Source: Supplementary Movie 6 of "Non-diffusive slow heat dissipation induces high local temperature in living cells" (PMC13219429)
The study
The authors inject a fluorescent polymeric thermometer, whose fluorescence lifetime reports temperature, into living COS7 cells. They heat a spot about 1 µm wide with a focused 1480 nm infrared laser and map temperature by fast fluorescence lifetime imaging, to compare heat dissipation in cells with ordinary heat conduction.

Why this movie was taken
It maps a small region of cytoplasm around local heating; a companion movie does the same in the nucleus. It appears to match a figure in which the laser (1.1 mW) was on for 5 s, maps were taken every 41 ms from just after it was switched off, and recordings from 10 cells were averaged. That the printed 0.000 s is the switch-off is likely but not stated. Each square is one map pixel. Colour is ΔT, relative to a late reference temperature, from 0 (dark blue) to 5 °C (dark red); values beyond the scale cannot be distinguished. The clock runs from 0.000 to 3.977 s. No scale bar is shown.

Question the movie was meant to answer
How does the temperature distribution around the heated spot in the cytoplasm change over time?

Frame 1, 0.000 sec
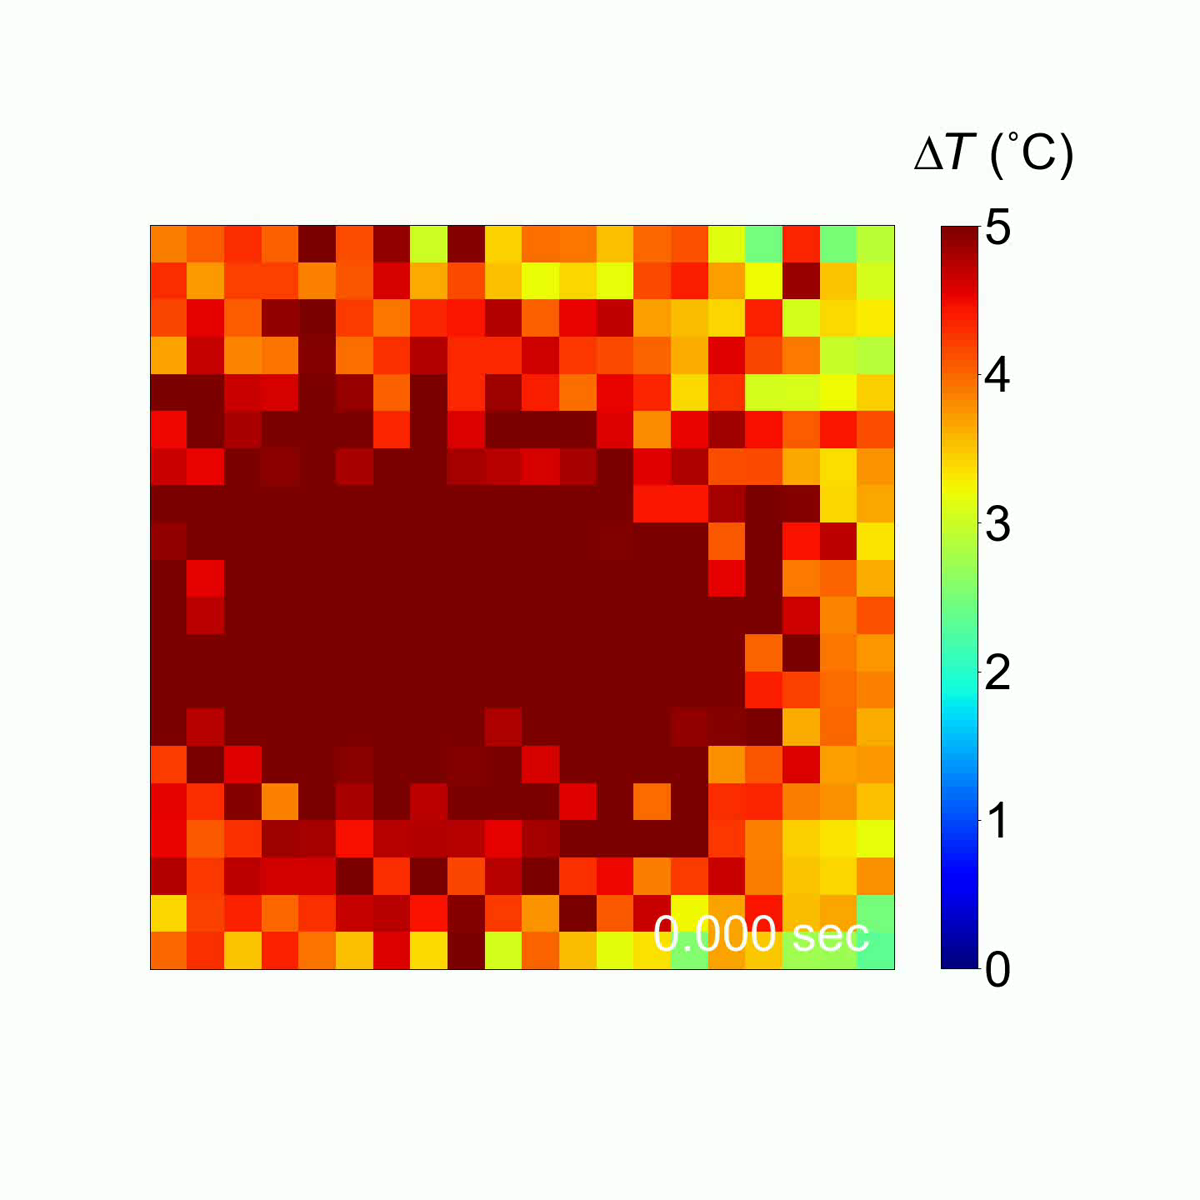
The cytoplasm of a living COS7 cell is being tested as a heat-carrying medium. It is mostly water, crowded with proteins, RNA, cytoskeletal filaments and membrane-bound organelles. Water absorbs the 1480 nm light and warms, and heat then passes to the surrounding cytoplasm and out to the medium and glass. The injected polymer reports this: thermometers of this family lose bound water and shrink as they warm, which lengthens their fluorescence lifetime (PMC4333297). In plain water, conduction across about 10 µm takes roughly a millisecond or less, so a micrometre-scale hot spot should flatten within one 41 ms map. Heat persisting longer could mean that cytoplasmic structures or molecular rearrangements slow its release, but a broadly warmed surrounding or slow polymer recovery could also contribute.

Here the cytoplasm is strongly heated, at or very near laser switch-off. A broad core, about two-fifths of the region, reads 5 °C or more, so its true peak is hidden, while most of the periphery is 3–4.8 °C above reference and its coolest parts about 2.5–3 °C. Warming therefore reaches the whole mapped region, somewhat unevenly: the core extends to one edge and falls off toward the opposite one. Such a steep core is what continued heating would maintain, so part of this map may have been recorded before the laser went off. Scattered neighbouring differences are probably measurement noise, since the map likely averages ten cells and cannot resolve individual organelles.

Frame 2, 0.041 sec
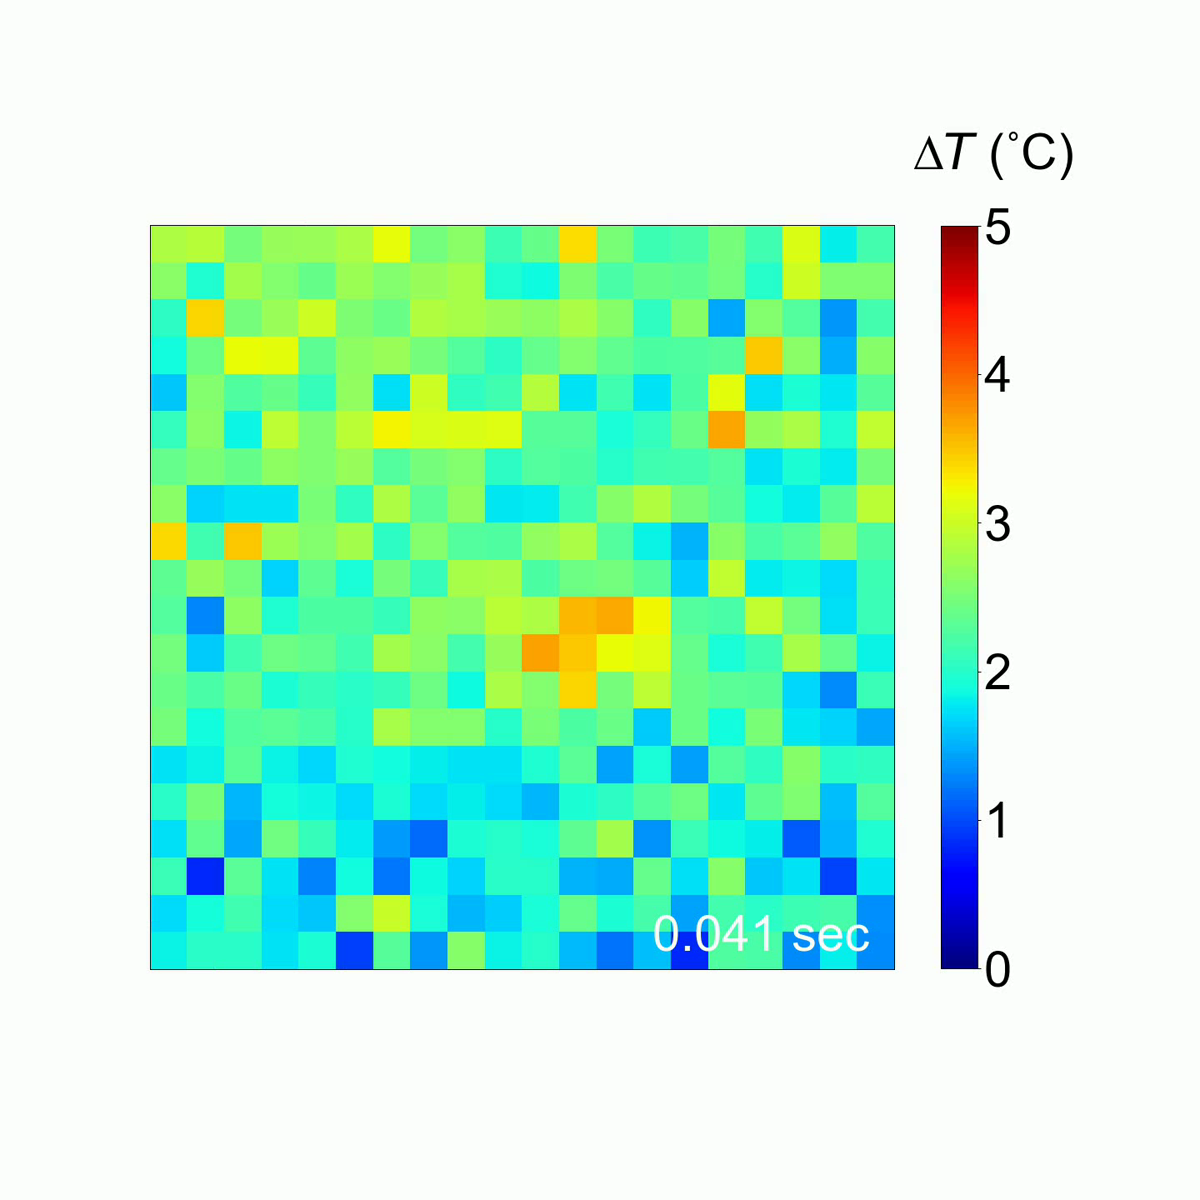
The cytoplasm loses much of its stored heat within a single map interval. The core falls from at least 5 °C to about 2–2.8 °C, while most of the periphery drops from 3–4.8 °C to about 1.5–2.7 °C, so the steep gradient between them nearly vanishes. This is the fast phase expected of conduction through watery cytoplasm into the medium and glass, but its true rate is hidden by the 41 ms sampling and the saturated core.

Cooling is incomplete: about 2.3 °C remains almost everywhere. Being so widespread, this remainder could be a warmed surrounding still draining heat, slow release by cytoplasmic structures, or lagging polymer rehydration. One compact patch inside the former core still reads about 3–3.6 °C, roughly 0.9 °C above its surroundings. No other patch of that size stands out half as much, so it is probably a real remnant of the heated spot. The fall from about 2.5 °C to 1.9 °C toward one side might reflect cooling during a line-by-line scan rather than regional differences in the cytoplasm.

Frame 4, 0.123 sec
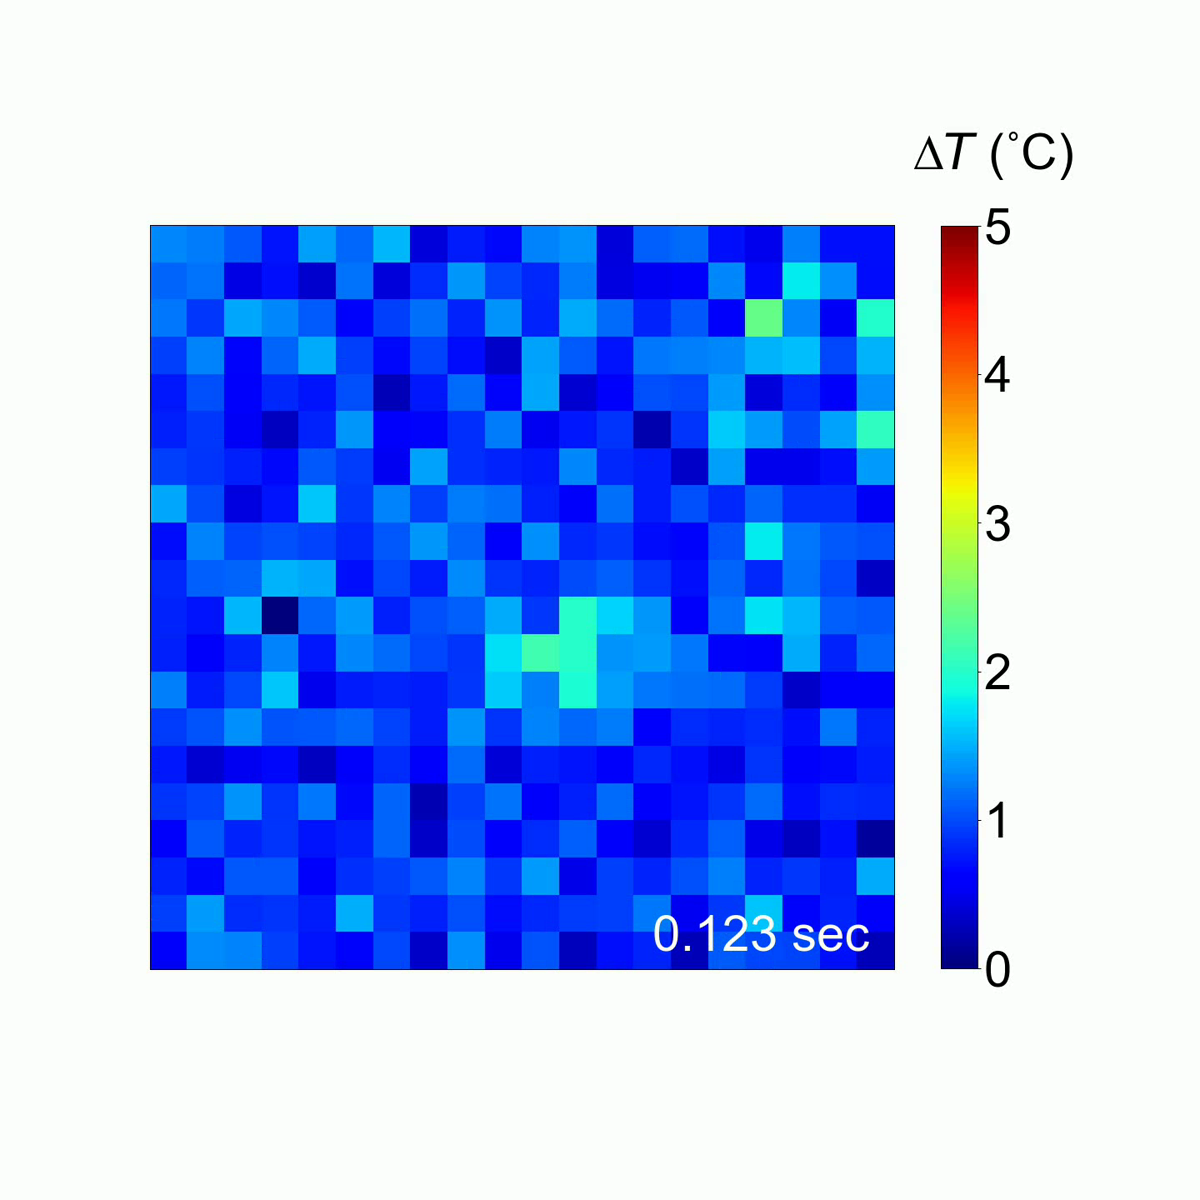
The heated spot in the cytoplasm is now cooling differently from its surroundings. The surrounding cytoplasm falls from about 2.3 °C to roughly 0.9 °C, with most of that loss in the first half of the interval. The warm patch in the former core persists at the same place, with its hottest points near 2 °C. Its excess over the surroundings stays near 1 °C while the surroundings lose most of their heat, then slips to about 0.7 °C in the second half.

A warmed surrounding that is still draining could explain the widespread residue, but not this local excess: with the laser off, conduction through watery cytoplasm should erase it within milliseconds. Other work puts the resistance of cells to heat flow at about six times that of water (PMC10707128), which would lengthen this only to several milliseconds. The cytoplasm around the patch gains no excess, so the patch does not visibly broaden. Structures or molecular rearrangements at the spot may be releasing heat slowly. Alternatively, the thermometer polymer, heated most strongly there, may be slow to rehydrate, or heating may have altered its local environment; lifetime alone cannot separate these. The earlier fall toward one side has shrunk along with the cooling rate, which fits cooling during a scan.

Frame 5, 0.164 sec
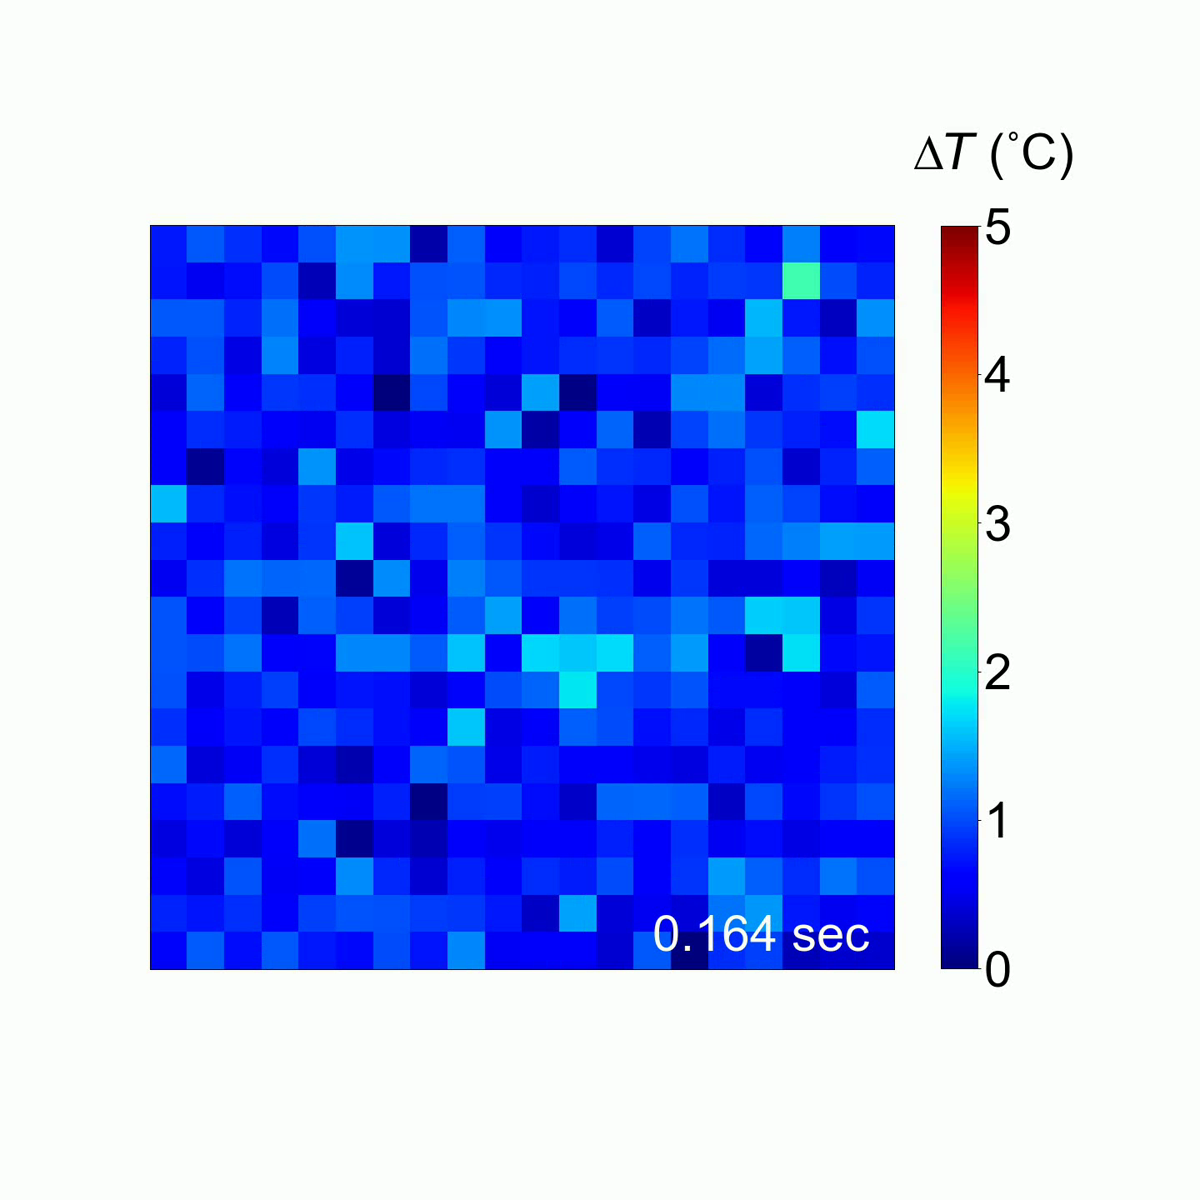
The cytoplasm is now in slow cooling. The surroundings slip only from about 0.9 °C to roughly 0.8 °C, far less than in the first 41 ms, as expected if a warmed cell, medium and glass are still draining.

The heated spot still holds its own excess, but this shrinks faster than the background cools. The patch in the former core falls from about 0.7 to 0.4 °C above its surroundings, its hottest points dropping from about 2.2 to 1.7 °C. It remains the clearest warm patch of its size and fades in place, with no gain in the cytoplasm around it. A few other warm pixels recur elsewhere as isolated points or near one corner, unlike this compact, declining patch. Heat leaving the spot by plain conduction should already be gone. Slow release by local structures would fit, but so would slow rehydration of the thermometer polymer, and this interval does not separate them.

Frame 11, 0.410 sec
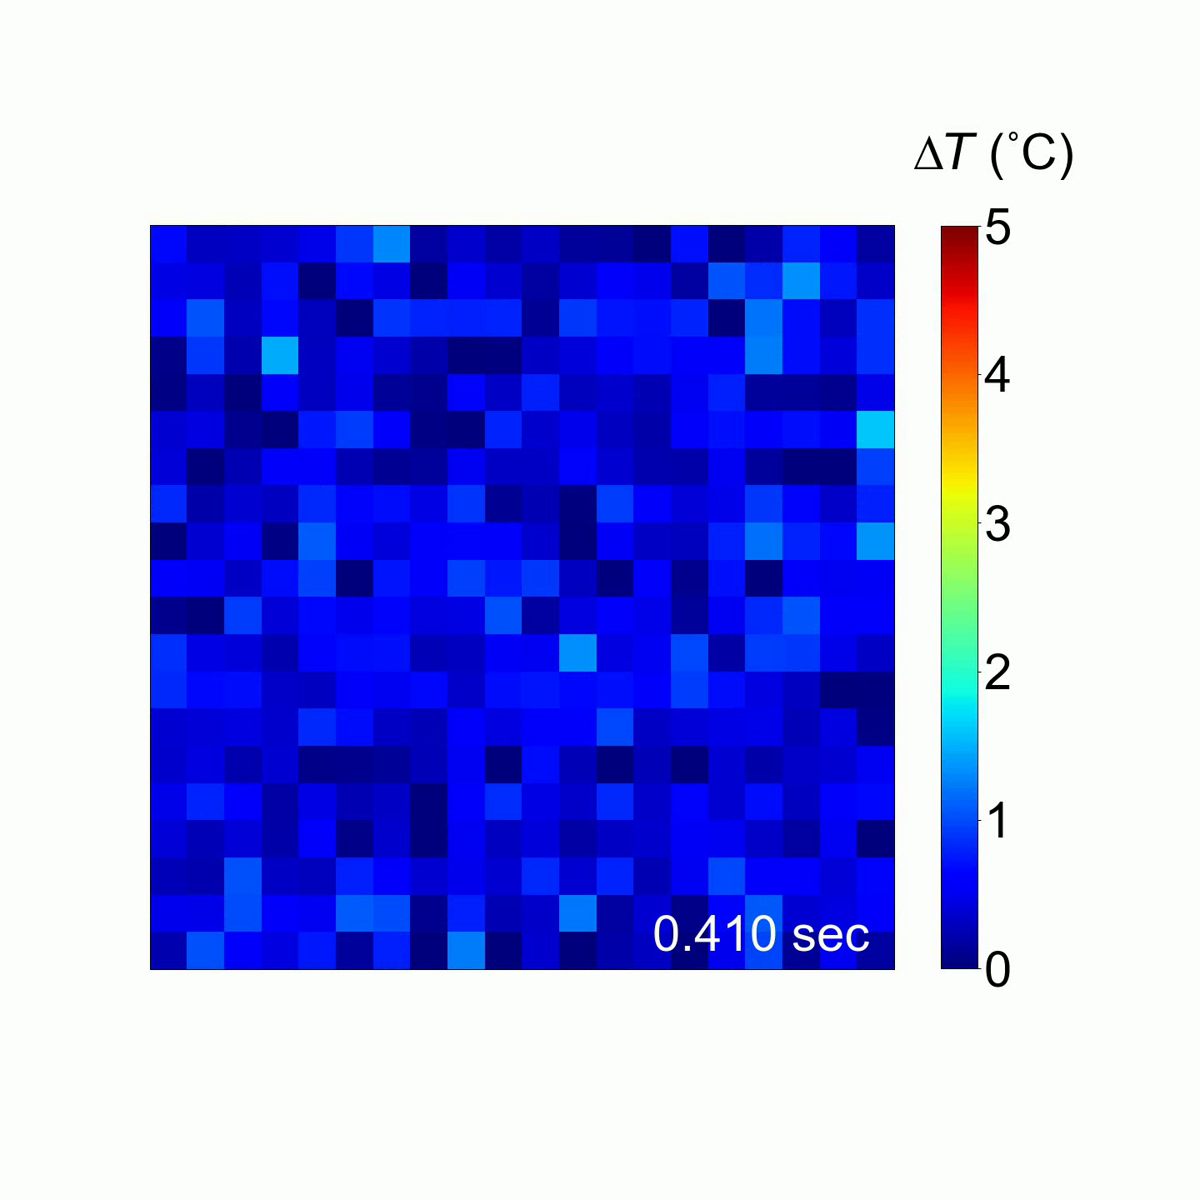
The cytoplasm keeps cooling slowly, and the heated spot loses most of its excess. The surroundings drop from about 0.8 to roughly 0.5 °C over 246 ms, at a lower average rate than before. This broad decline fits a warmed cell, medium and glass draining together. During 5 s of heating, conduction in water can carry heat over a millimetre or more, and the beam probably also warmed water above and below the focus, so such a reservoir would empty slowly. Slow polymer rehydration across the region could add to it.

The warm patch holds about 0.4 °C above its surroundings for the first 80 ms, then drops to about 0.2 °C and lingers there. It breaks into separate warm pixels, one still about 1.3 °C, without visibly spreading. Pixels far from the core that read as high recur at fixed places and look more like offsets than retained heat. The spot therefore keeps a small excess for at least a few tenths of a second, tens of times longer than conduction through water should allow. Its fading could equally reflect heat release by local structures or recovery of the thermometer.

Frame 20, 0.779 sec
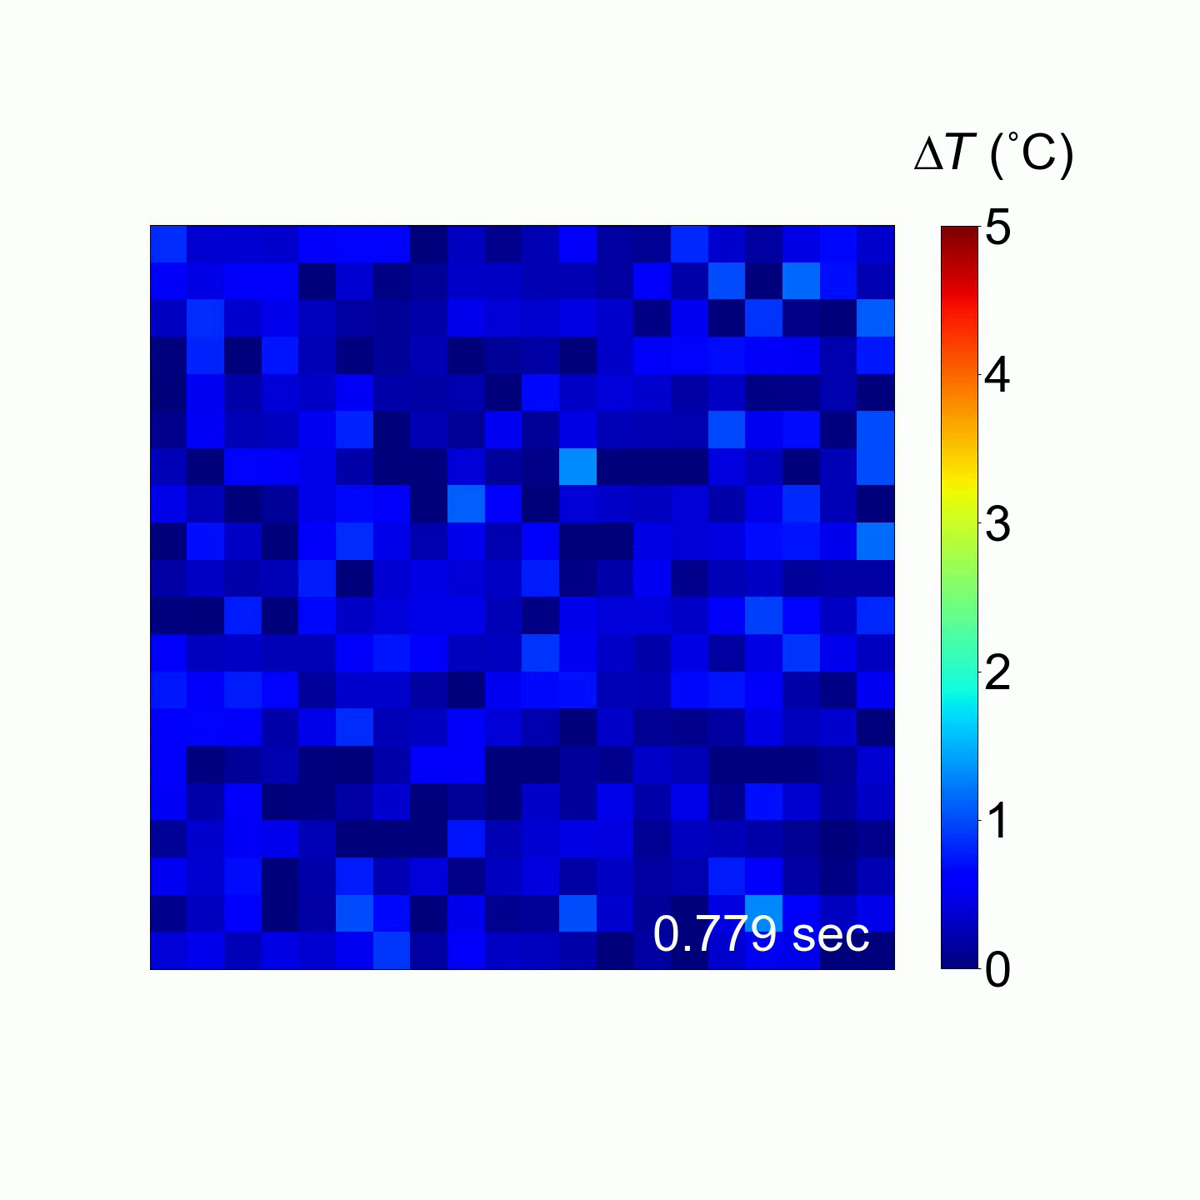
The cytoplasm is in the shallow tail of its cooling and is approaching the reference temperature. Its typical value slips from about 0.5 to roughly 0.35 °C over 369 ms, a change smaller than the scatter between pixels but clear when the whole map is averaged. Because readings below zero are hidden, the typical value is a safer guide than the mean; most pixels still lie above zero, so a small residue remains.

The heated spot gives up its last measurable excess during this interval. The former core stays about 0.2 °C above its surroundings until roughly 0.6 s, with its warmest pixel often at 1.1–1.3 °C, and then sinks toward the background; by 0.779 s no clear gradient marks it. Such a slow local decline fits late heat release by structures at the spot or slow thermometer recovery, without separating them. A new warm pixel nearby appears in this map only and is probably noise. The uniform residue fits a warmed cell, medium and glass still draining, though slow polymer rehydration could contribute.

